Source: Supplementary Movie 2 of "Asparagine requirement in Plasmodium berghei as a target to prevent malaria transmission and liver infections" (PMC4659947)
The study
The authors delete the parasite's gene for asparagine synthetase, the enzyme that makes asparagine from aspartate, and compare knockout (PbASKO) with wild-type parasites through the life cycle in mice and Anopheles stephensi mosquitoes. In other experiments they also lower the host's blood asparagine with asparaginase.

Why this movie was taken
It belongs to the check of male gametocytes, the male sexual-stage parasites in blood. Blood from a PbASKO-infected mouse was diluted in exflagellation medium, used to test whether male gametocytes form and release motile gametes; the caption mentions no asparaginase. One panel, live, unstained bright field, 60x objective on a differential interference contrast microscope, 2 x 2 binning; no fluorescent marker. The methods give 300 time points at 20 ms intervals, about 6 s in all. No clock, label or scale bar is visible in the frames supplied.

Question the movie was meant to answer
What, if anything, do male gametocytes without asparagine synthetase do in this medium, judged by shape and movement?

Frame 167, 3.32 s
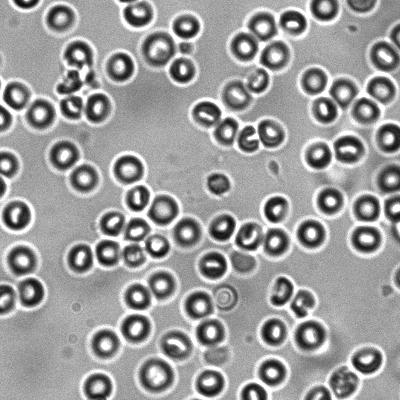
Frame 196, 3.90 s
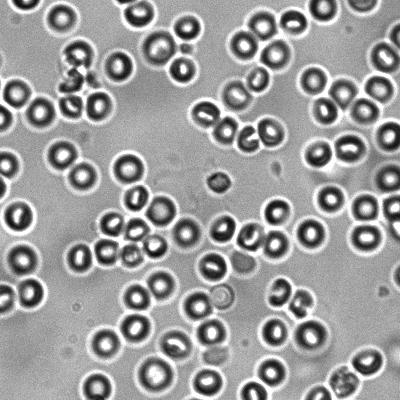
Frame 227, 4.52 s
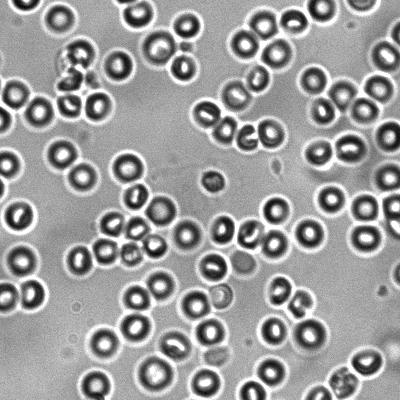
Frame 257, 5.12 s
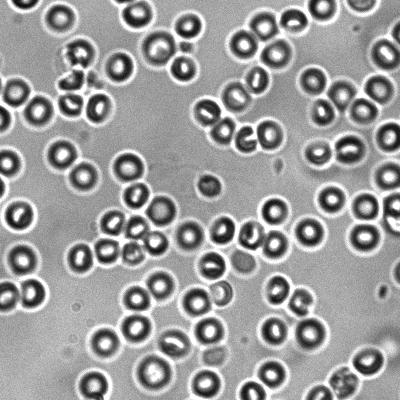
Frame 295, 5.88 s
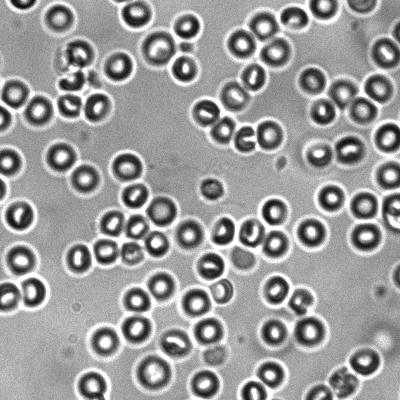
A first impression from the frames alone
The long flagellum changes from hooked to nearly straight, its far end stays beside a red cell, and the male is drawn toward it. Seen: from about 3.06 to 3.9 s the flagellum has a hooked far end. From about 4.5 s it lies flatter, ending at a small dark point beside a red cell, and that point is still there at 5.98 s. Over the movie the body shifts roughly half a red-cell diameter, mainly toward this side, with most of the shift after 3.9 s; most red cells shift much less. Inference: a tip held on a red cell or on the glass would turn a freely whipping flagellum into a tether, so bending would haul the body. A held tip could also give a gamete something to pull against during detachment. Established knowledge: male gametes bind red cells and emerging gametes tug on them, forming exflagellation centres. Capture of one tip before release, at this distance, would be an early step that is rarely resolved.

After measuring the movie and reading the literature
Malaria flagellum tip slides along red cells, untethered
In this 6-second clip, one long flagellum of one male malaria parasite unbends from a hook and lies beside a red cell, but its tip keeps sliding from one red cell to the next and the parasite is not reeled in, so a caught tip hauling the parasite is not supported.

Tests that could not be run come first: adhesion of the tip cannot be tested without a label, non-adhesive glass or red-cell removal, and the depth of the tip is unknown. All that follows is 1 flagellum of 1 male in 1 movie.

The first reader proposed that the far end of the flagellum was caught beside a red cell and that bending then hauled the body. The shape change is real: the far end is hooked from about 3.1 to 3.8 s and then opens out. The dark point is at the flagellum's end; the darkest path to the flagellum favours it in 19 of 19 sampled frames, a lenient test with small margins, and by eye they join in about 13 of 20.

The point is not held. A dark end already lies in the notch between red cells in frames 57-142. From about 3.7 s it travels some 25 px, nearly a red-cell diameter. It leaves one cell (22 to 47 px) and comes beside another (33 to 23.5 px). Relative to that second cell it slides in 3 of 3 late windows, at 9, 12 and 6 px/s. Between 5.16 and 5.80 s its distance from the cell centre is steady but it still slides along the rim. Fast tip jitter does not fall near 4 s.

The body shifts 14 px, 9.8 px of it after 3.9 s, against 1.8 px for the median red cell. Against my reading, 6.1 px of the late shift is toward the tip, beyond drift, the tip never leaves the red-cell margin, and body wriggling lessens after about 2 s. But 7.6 px is across that line, and body-tip distance shows no net reeling-in: 66-67 px early, 58-62 hooked, 60-66 later. A second flagellum beats below the body; that it pushes the body is untested.

A held tip was seen in 0 of 4 other movies, of which 2 were informative: wild-type and treated wild-type bodies shift about 36 and 20 px, beyond background shifts of 5.1 and 6.6 px, with no tip seen fixed.

The paper reports exflagellation and counts centres; no figure opened shows tips. The nearest paper, PMC8853644, already states that emerging microgametes adhere to neighbouring erythrocytes.

I read this as ordinary exflagellation, a flagellum unbending and sliding along crowded red cells (about 78%); weak sliding adhesion about 14%, firm capture and hauling about 4%.

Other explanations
(1) Firm tip capture at ~4-4.5 s hauling the body: about 4%. For: body moves 6.1 px toward the tip after 3.9 s. Against: the tip slides in every late window, changes neighbours, and body-tip distance is not lower afterwards. (2) Weak sliding adhesion to red cells, possibly with slight pull: about 14%. For: tip hugs the margin, holds a constant 23.5 px from the cell centre for about 0.6 s while sliding; adhesion of male gametes to red cells is published. Against: nothing here separates it from bumping. (3) Dot is separate debris: about 3%. Against: the hook's end becomes the dot; joined path in 19 of 19 frames, though by eye the join is faint in frames 235-251 and 285-300. (4) Field drift as the whole cause: about 1%; median red-cell shift under 3 px.

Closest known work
Nearest: PMC8853644 (opened by keyword), P. falciparum live imaging; emerging microgametes adhere to neighbouring erythrocytes. Same: flagella of an exflagellating male touching red cells. Differs: species, label; no tip-tether measurement in the passages read, videos not viewed. Left as new: only a description of one sliding tip; no mechanism. PMC6175877 (opened by keyword): P. falciparum males attach to red cells and need P230p for this; P. berghei single mutants still form centres. Differs: cluster level. PMC4150949 (opened by keyword): vigorous beating completes cytokinesis and frees gametes; no tip contact in passages read. PMC10719364 (opened by keyword): 3D EM of exflagellating P. berghei; no live tip behaviour in passages read.

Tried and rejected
My earlier statement that the tip pauses from 5.16 to 5.80 s was wrong: only its distance from the cell centre is steady; it slides at 6.0 px/s along the rim. Automatic tracking in the hook phase was rejected for eye-read positions. Tip-body high-pass correlations ran from -0.68 to 0.56 with inconsistent signs, so they neither support nor exclude a pull. One control-particle track jumped, another was noisy; only the particle at (173,158) is used as noise reference. Weak 4-7 Hz body peaks early, lower power late, and smaller body high-pass SD after 2 s (x 1.58-1.69 to 0.72-0.94 px) were not interpreted; reduced wriggling would also fit a restraint, but it begins before 4 s. No held-tip or tether report found in search. Tests that cannot be run: adhesion (labelled membrane, non-adhesive glass, no red cells) and axial position of the tip.

